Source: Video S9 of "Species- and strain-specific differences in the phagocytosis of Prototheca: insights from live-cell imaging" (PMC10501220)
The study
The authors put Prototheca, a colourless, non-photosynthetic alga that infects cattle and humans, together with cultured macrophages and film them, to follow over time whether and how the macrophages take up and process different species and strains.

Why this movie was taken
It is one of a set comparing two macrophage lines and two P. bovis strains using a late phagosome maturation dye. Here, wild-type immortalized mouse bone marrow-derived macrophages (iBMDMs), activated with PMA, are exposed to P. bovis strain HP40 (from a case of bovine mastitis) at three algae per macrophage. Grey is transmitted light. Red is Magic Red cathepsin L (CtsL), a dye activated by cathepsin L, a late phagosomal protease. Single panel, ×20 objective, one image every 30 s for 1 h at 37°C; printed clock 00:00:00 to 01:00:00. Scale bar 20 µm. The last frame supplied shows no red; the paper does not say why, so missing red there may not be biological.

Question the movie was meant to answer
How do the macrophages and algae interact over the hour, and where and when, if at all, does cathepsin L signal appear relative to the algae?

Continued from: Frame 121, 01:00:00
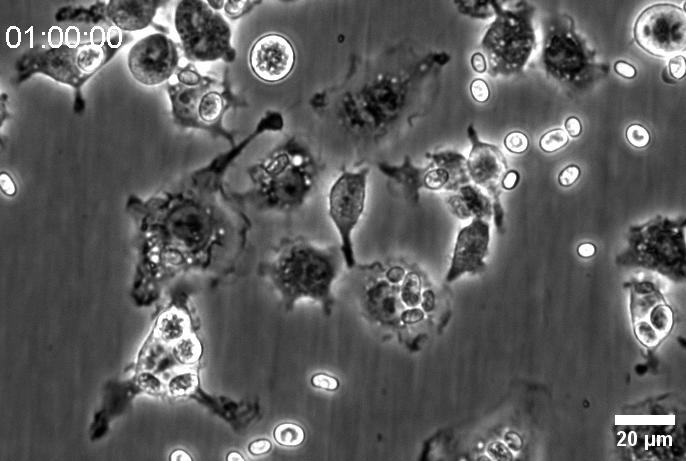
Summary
Macrophages capture algae by wrapping actin-driven membrane around them, then bring lysosomal cathepsin L to the phagosome. All algae began outside, while macrophages already held protease-active compartments. The first uptakes came by about 00:02:30–00:05:30, often within a minute or two of spreading over the prey. Signal overlapped algae from 00:07:30 and stood well above the cytoplasm on the upper-left cell's first alga by 00:12:30. Fed cells kept eating: the lower-left macrophage held four algae, all labelled by 00:24:00, and the spiky lower-central cell also took four. Delivery was uneven: the central-cluster alga gained only modest signal, and the spiky cell's older meals were labelled only by about 00:36:30. The fluorescence record is empty from 00:39:00. Afterwards the right-edge and lower-right macrophages each took another alga (by about 00:43:00–00:44:00). At 01:00:00 engulfed algae kept their outlines, with no visible digestion, clear escape or daughter release.

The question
The movie answers partly. Macrophages clearly engulf multiple algae and carry them inward (00:07:30, 00:24:00, 00:45:30). Cathepsin L signal gathers on engulfed algae and stays near background on free ones, usually minutes after enclosure: clearest in the upper-left cell at 00:12:30–00:16:00, the lower-left cell at 00:16:00–00:24:00 and the upper-left two-process cell at 00:24:00–00:27:00. Diffuse signal falls in several cells without algae over the same period, so these gains are not a general brightening. Baseline signal at 00:00:00 means early overlap is not delivery. Widefield images cannot separate phagosome–lysosome fusion from lysosomes clustered outside, nor confirm sealing. Signal after 00:39:00 is unknown, and algal survival is untested. One movie cannot compare strains or macrophage lines.

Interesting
1. Phagosomes mature unevenly within one macrophage. In the spiky cell at 00:38:30 the older algae are labelled and the lower pair is not; its compact protease patch shrank early on but persisted as signal spread over the older meals. A limited lysosome pool may serve phagosomes in turn. The pattern is fairly sure, the cause a guess. Test: confocal imaging of LAMP1, Magic Red and a membrane-sealing marker.

2. The presumed 15 µm sporangium touched several macrophages but was never engulfed, although algae of about 10 µm were. Size, wall chemistry or brief, weak contact could explain it. With one example, confidence is low. Test: offer size-sorted algae and matched beads.

3. Macrophages differ in appetite. The narrow cluster cell ruffled vigorously yet left an alga on its flank from about 00:48:00 to 01:00:00. An alga that lay on one upper-left macrophage from 00:02:30 for half an hour was apparently taken by its neighbour within about two minutes (00:33:30–00:35:30), so prey alone does not decide. Receptor levels, activation or contact geometry may vary. The behaviour is fairly clear, its cause is not. Test: stain receptors after tracking, and present opsonised algae.

